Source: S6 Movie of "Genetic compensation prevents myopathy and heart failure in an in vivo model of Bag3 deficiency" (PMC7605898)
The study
The authors made a zebrafish line with a CRISPR/Cas9 frameshift deletion (19 nucleotides, exon 2) in bag3, a gene for a co-chaperone linked to human heart and skeletal muscle disease. They compare mutants and their siblings, with and without morpholino knockdown of other genes, for heart and muscle structure and function.

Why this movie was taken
It is a touch-evoked assay, used to test skeletal muscle function. The embryos are bag3+/+ and bag3+/-, injected at the one-cell stage with a morpholino against upf1, a factor needed for nonsense-mediated mRNA decay. bag3-/- embryos with the same injection are filmed separately. The assay is done at 72 hours post fertilization. Several embryos lie in one dish and are touched with a needle tip, the dark out-of-focus rod. Single transmitted-light view, no fluorescent marker; individual genotypes are not labelled. The paper says such movies last 10 to 30 s; the frame interval is not given. The scale bar is labelled only "200 Pixel".

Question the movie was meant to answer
How, if at all, do these embryos respond when the needle touches them?

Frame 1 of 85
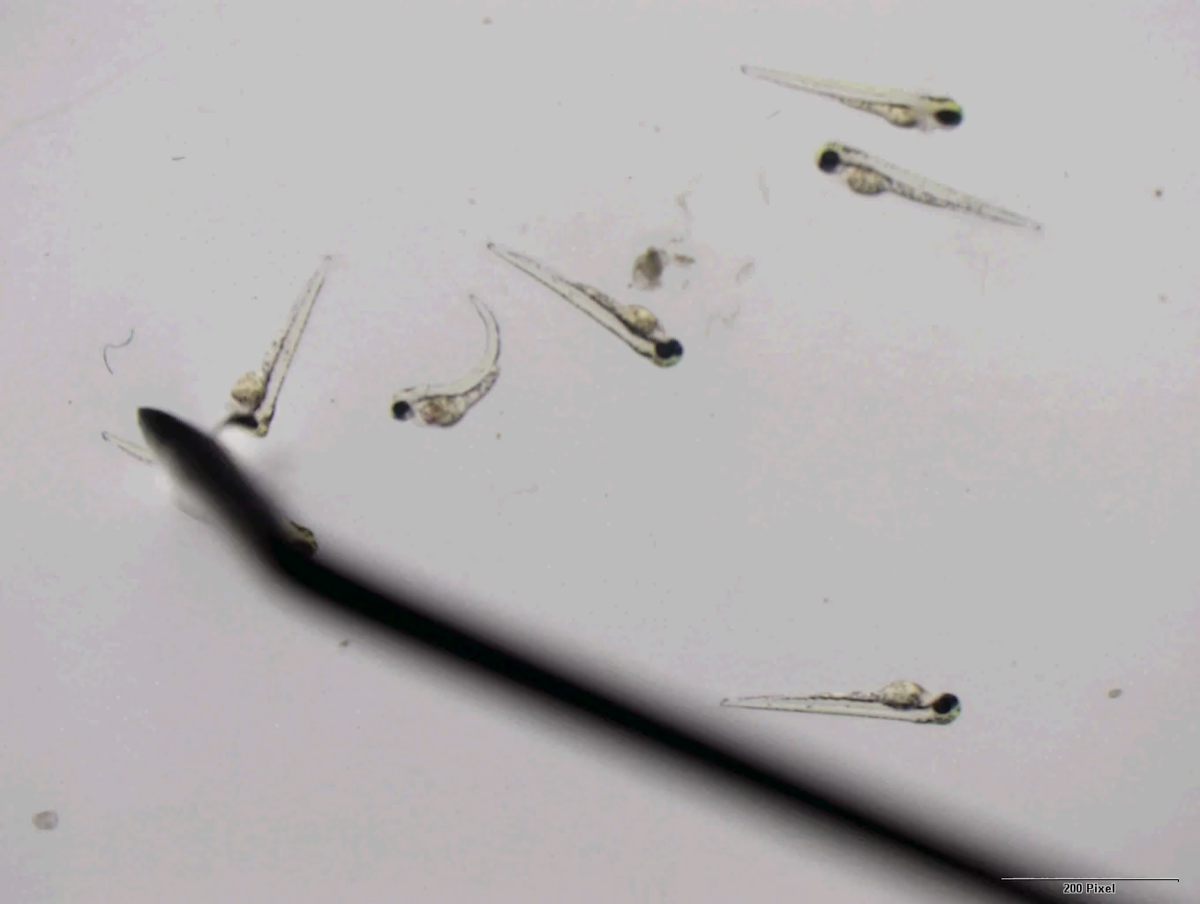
These 72-hour embryos are at rest, with a motor circuit that should already turn touch into escape. In zebrafish generally, trigeminal neurons in the head and Rohon-Beard neurons in the trunk sense contact and excite hindbrain and spinal circuits. Motor neurons then fire the segmented trunk muscle, first on one side to bend the body, then in alternation to swim.

The assay tests the end of that chain, the myofibres. Bag3 works with heat-shock chaperones to clear load-damaged proteins at the Z-disc, so fibres lacking it may fail under contraction. These siblings keep at least one normal bag3 copy. Upf1 knockdown should impair decay of transcripts with premature stop codons, a process that can trigger compensation by related genes in some mutants. Here, the siblings chiefly test whether the knockdown itself harms movement.

Seven embryos are discernible, one mostly hidden beneath the needle. Most lie straight on their sides with yolk remaining, as expected before the swim bladder inflates, and their trunks and pigmented eyes look grossly well formed. One holds its tail curved dorsally; a single frame cannot separate a fixed axis defect from a contraction. The needle overlies or adjoins two embryos, but contact and response cannot yet be judged.

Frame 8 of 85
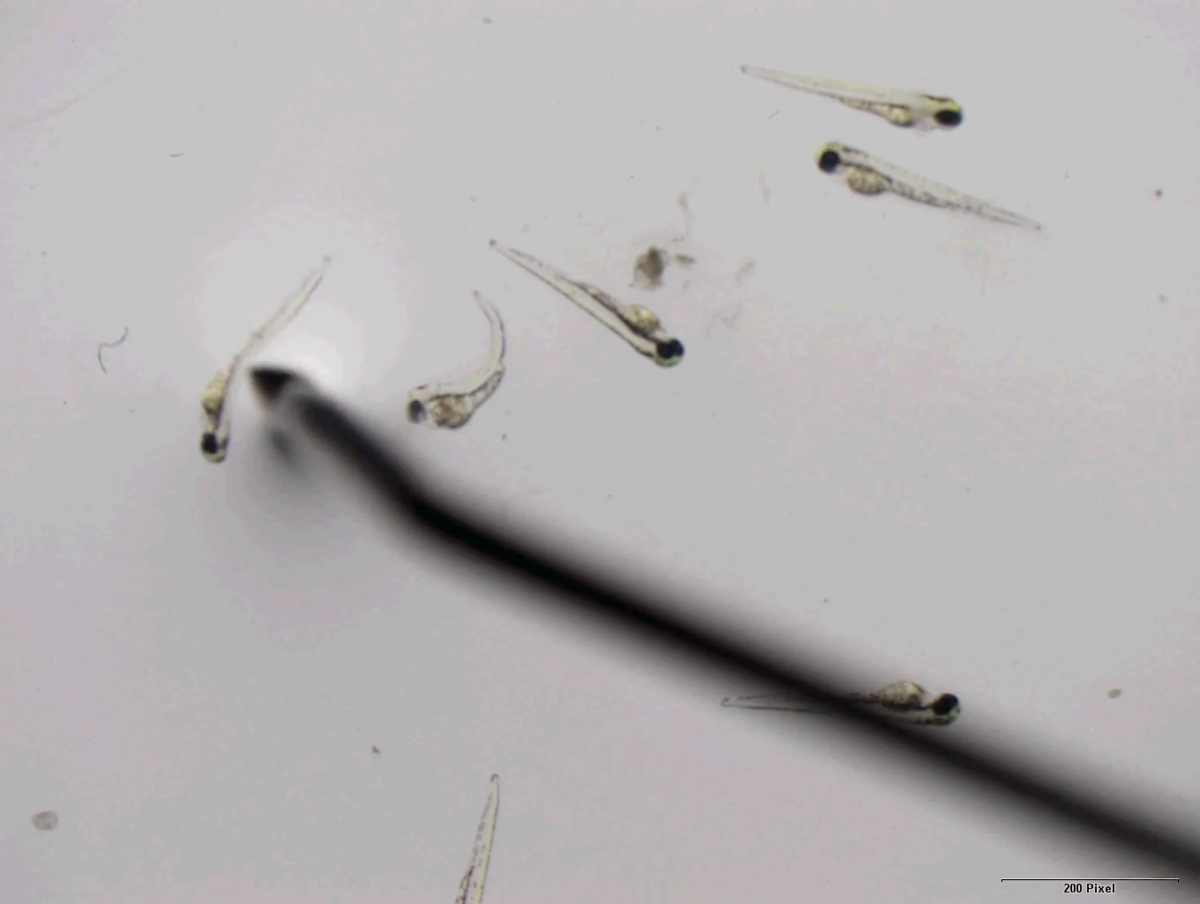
One embryo has escaped, so its path from touch sensation to trunk muscle works despite the upf1 knockdown. The animal lying under the needle turned and swam headfirst, covering about 1.3 body lengths within two frame intervals. One frame catches its trunk and tail in a smooth curve, which fits a one-sided myotome contraction, although the individual left-right beats fall between frames. It then slowed sharply and came almost to rest with only its tail in view, as expected of a short burst that ends once motor drive stops. A passive push would hardly carry it so far clear of the needle.

The needle then reached a second embryo at the head, and its front half now looks displaced around the tip while the tail tip stays put. A fibre that otherwise stays fixed to the dish shifts away from the needle in the same frames, so the water surface bent by the needle is displacing the image. The curved trunk is therefore poor evidence of either a contraction or a push, and contact is not certain.

The curved embryo keeps its dorsal flexure throughout, favouring a fixed axis defect over a contraction. Its image shifts slightly as the needle nears, and the more distant embryos stay still.

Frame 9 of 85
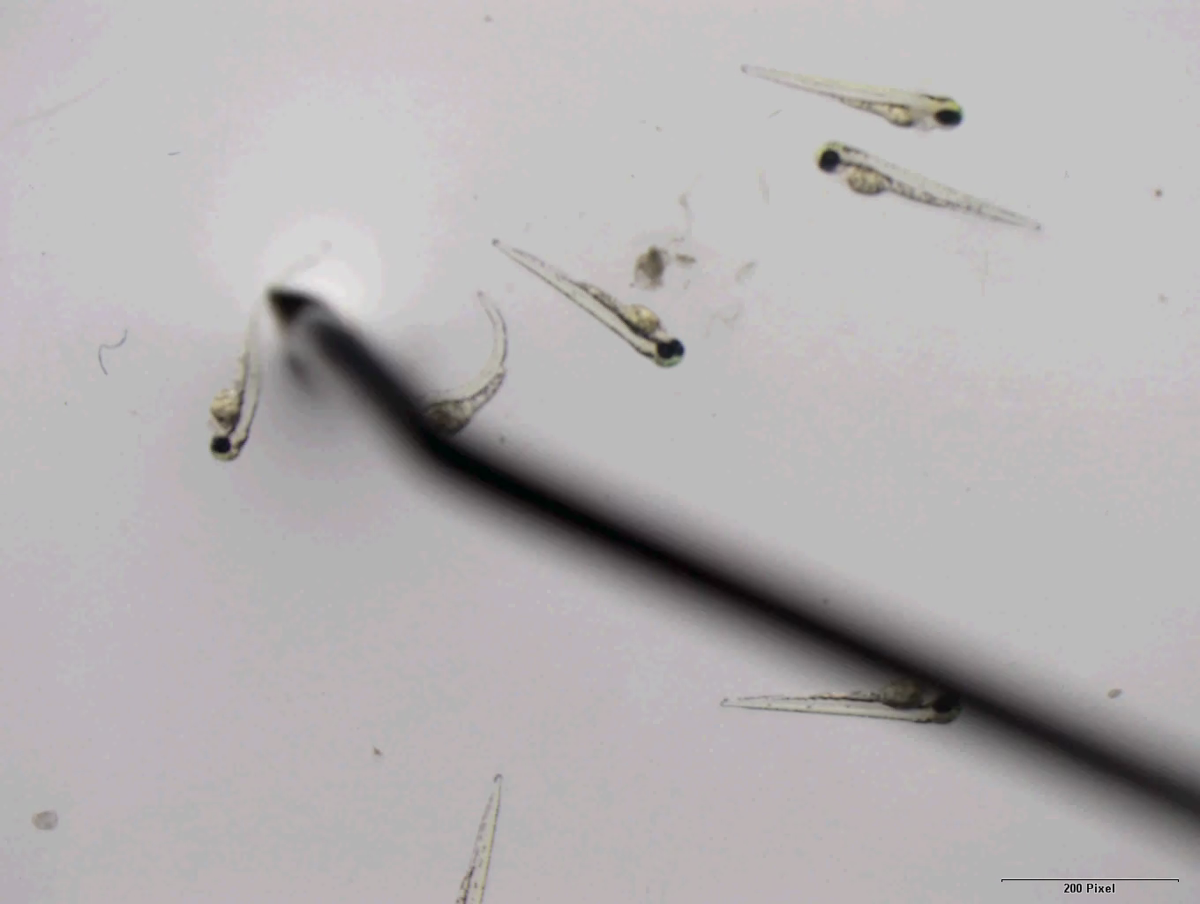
The second embryo has still not launched an escape, even though the needle tip has moved from beside its trunk to overlie its tail. Its head ends close to its earlier resting place while the trunk seems to bend around the tip. The fixed fibre on the dish is still displaced, so the bent water surface above the embryo probably makes most of this curve. Without forward travel there is no sign of the myotomes driving a swim, though a weak, brief bend could be missed between frames.

Tail contact should recruit trunk sensory neurons (Rohon-Beard cells and, by this age, dorsal root ganglion cells) rather than the trigeminal cells of the head. In zebrafish, escapes start within tens of milliseconds of an effective touch, so a swim could show by the next frame. The tip may lie at the water surface above the tail rather than on the skin, so this is not evidence of muscle failure.

The curved embryo keeps its flexure as the shaft covers its head, and the others remain at rest.

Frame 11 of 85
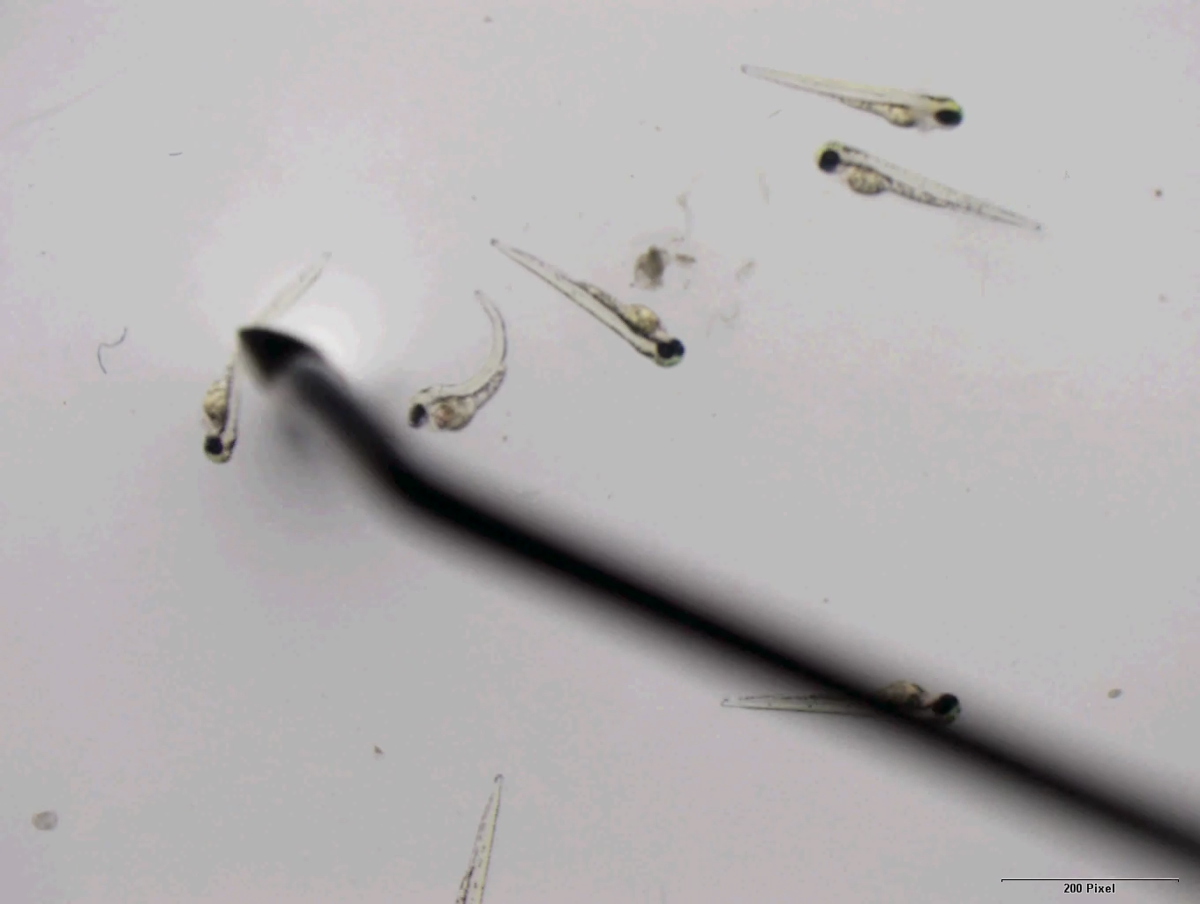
The second embryo still does not escape, although the needle tip moves off toward its tail and then returns over its mid-trunk. Its trunk image swings as the tip reverses, while the head barely shifts and the tail re-emerges beyond the tip close to where it lay before. The image changes follow the needle, and the fixed fibre nearby remains displaced, so light bent by the dimpled water surface explains the swing better than muscle or a mechanical push. An escape would need the myotomes to contract in waves that carry the head forward. The needle and its glare briefly hide the tail, so a small flick could be missed. If the tip has not reached the skin, the sensory neurons have had little to respond to; weak sensory drive or weak muscle cannot be separated from that by posture alone.

The curved embryo keeps the same dorsal flexure once the shaft uncovers its head, strengthening the case for a fixed axis defect. It and the embryo under the shaft stay in place as the shaft passes, probably above them, so their stillness does not test their touch response.

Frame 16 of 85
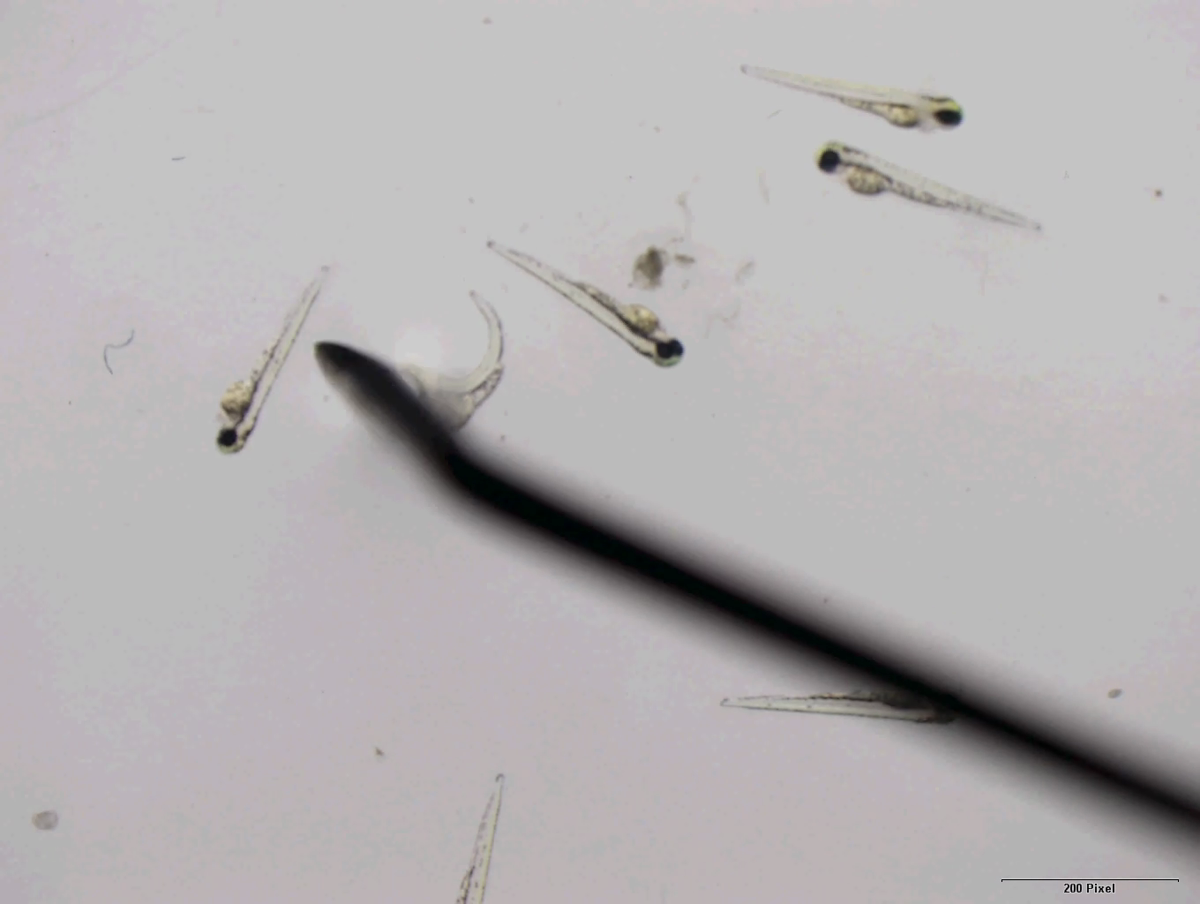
The second embryo is back in a straight resting posture as the needle withdraws, and it still has not swum. The trunk looks straight again as the fixed fibre's image also returns to its place, so most of the earlier bend was an effect of the bent water surface, not of muscle, recoil or dragging. The head lies only about a twentieth of a body length from where it was before the approach and the tail tip almost where it was, so the animal itself was hardly moved. There is no lasting kink or sustained contraction. Its stillness says little about its circuit or muscle, because the needle may never have pressed on the skin; a raised escape threshold or poor muscle output remain possible.

The curved embryo's head and front trunk look distorted beside the shaft, while the tail keeps its dorsal flexure and place. This is probably the same optical effect, and it launches no escape. The embryo that escaped earlier remains at rest, consistent with a single completed swim bout.

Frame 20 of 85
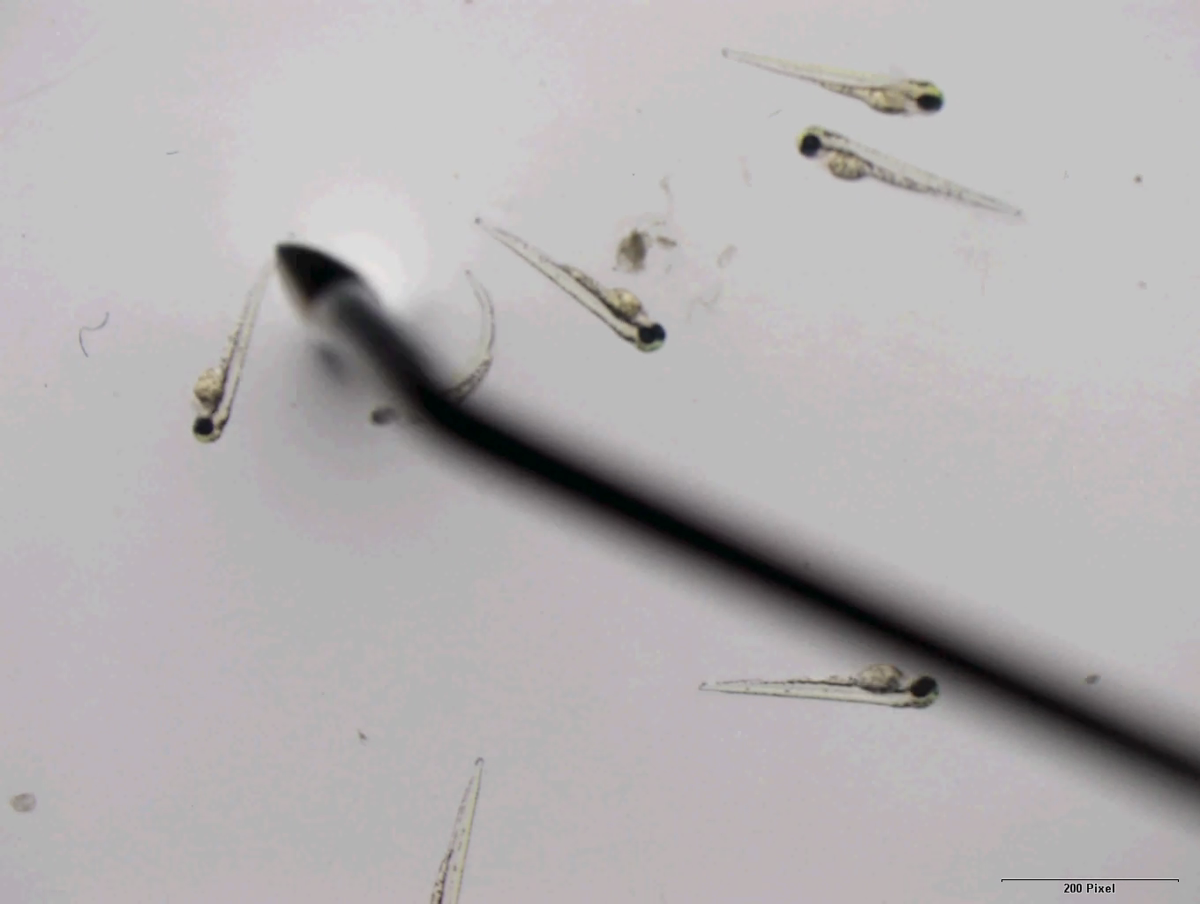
The second embryo is approached again near the tail tip and still does not launch an escape. It lies straight and still until the last frame interval, when the needle jumps to the end of its tail and the hind trunk seems to swing away from the tip. The head gains no ground beyond a shift shared by every animal, which is the dish moving rather than swimming. A fixed fibre moves away from the needle in the same frame, so the swing is probably again the image bent at the water surface; a light push or a weak contraction of the far-side myotomes could add to it. A full escape may still follow, as only this one frame comes after the approach.

The curved embryo's image changes in the same interval: what is probably its head appears beyond the shaft, and its tail flexure looks shallower. With the fibre displaced too, refraction explains this more simply than a roll or an active bend. The dorsal curve persists, so an axis defect remains likely.

The remaining embryos, including the earlier swimmer, stay at rest.

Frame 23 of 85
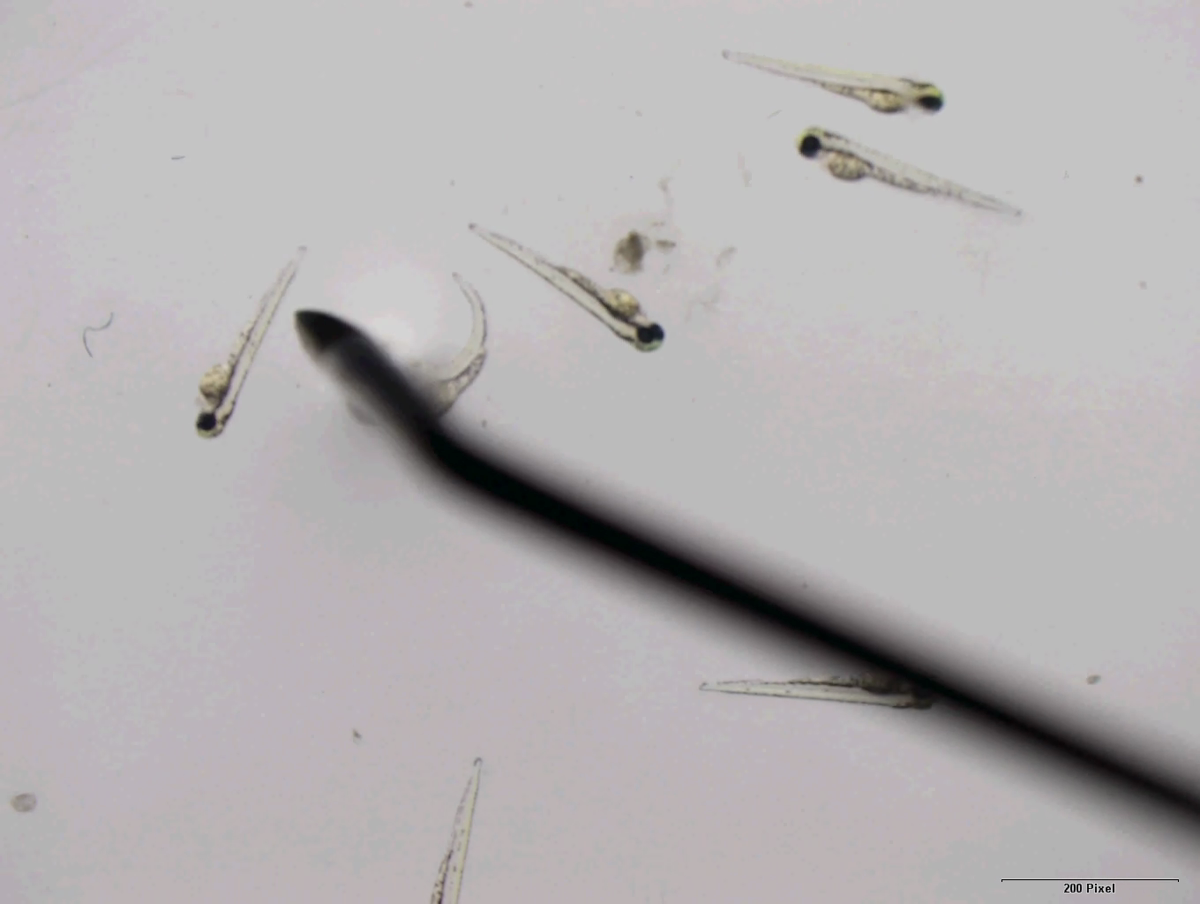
The second embryo has not escaped after the needle's latest approach to its tail. As the needle retreats, the image of the hind trunk swings back and the body rests straight, with the head gaining no meaningful ground. The fixed fibre's image returns almost fully in the same frames, so this is mainly the water surface relaxing and not elastic recoil or alternating myotome contractions. The first embryo swam more than a body length in two frame intervals, so three intervals should reveal a comparable swim. Contact with the skin is unproven, so the absent response cannot be placed in the sensory neurons, the circuit or the muscle.

The curved embryo's tail looks more strongly bent again as the needle withdraws, and what is probably its head is no longer seen beyond the shaft. The shallower curve was temporary and followed the needle, as refraction would, so it does not argue for muscle contraction.

The straight embryo nearest the curved one seems to shift its tail slightly while its head stays put, but that shift reverses with the others and is probably optical too. The rest show no escape.

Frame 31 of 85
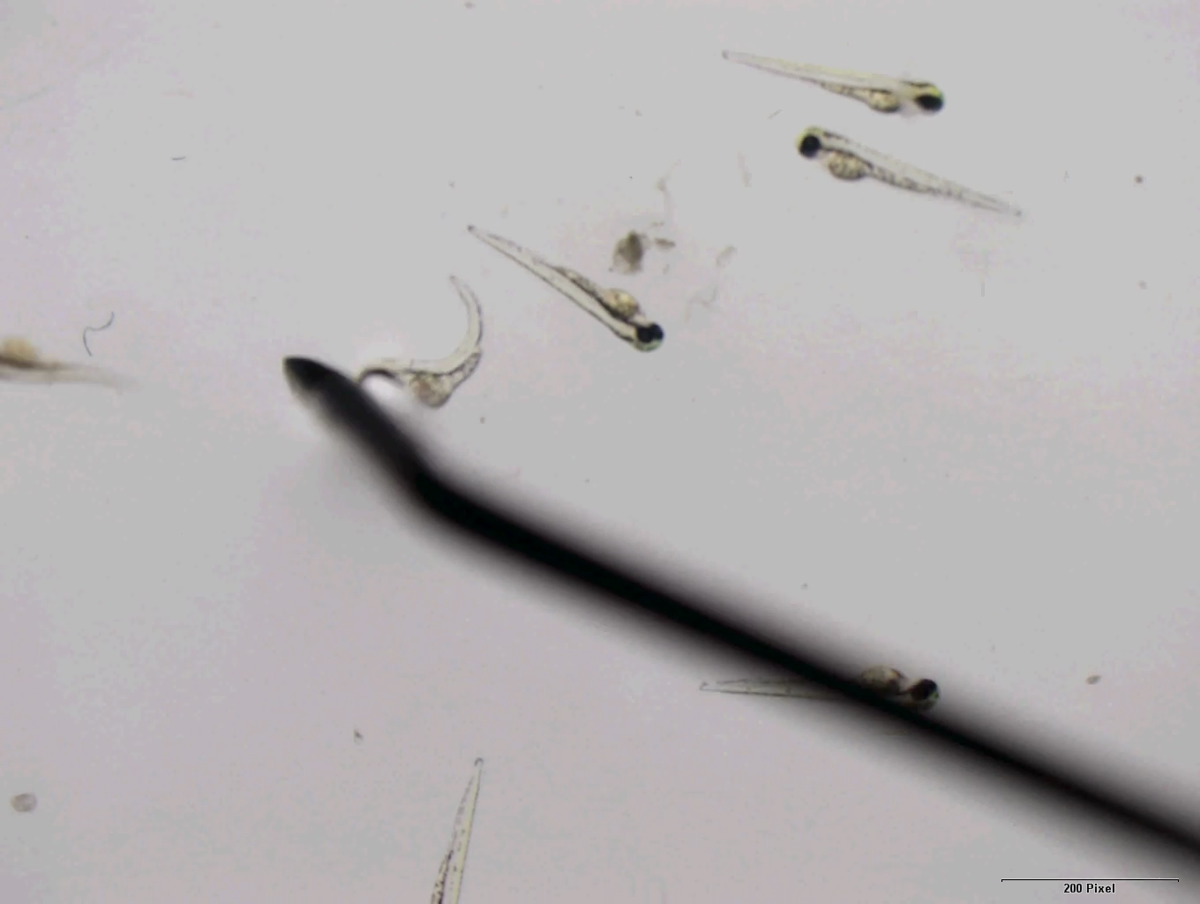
The second embryo now escapes, so its touch pathway and trunk muscle work after all. While the tip overlies its tail for several frames, the trunk only appears to tilt and the head stays put. Then, within one interval, the embryo vanishes from its resting place and a fish appears about a body length away, turned by roughly a right angle and leading with its head, now out of view. Its blurred tail suggests that it is still moving or off the focal plane. The turn fits a strong one-sided myotome contraction followed by swimming, though the bends themselves are not resolved.

The stimulus changes in the same interval. The tip sweeps from the tail across the hind trunk, looks sharp, and no longer displaces the image of the fixed fibre, so it has probably broken through the water surface. This may be the first firm skin contact, which weakens the earlier possibilities of muscle failure or a raised threshold.

The curved embryo's yolk and front trunk emerge beside the shaft with the dorsal flexure intact and no escape, again favouring a fixed axis defect; its hooked head image is probably distorted beside the needle. The others stay at rest.

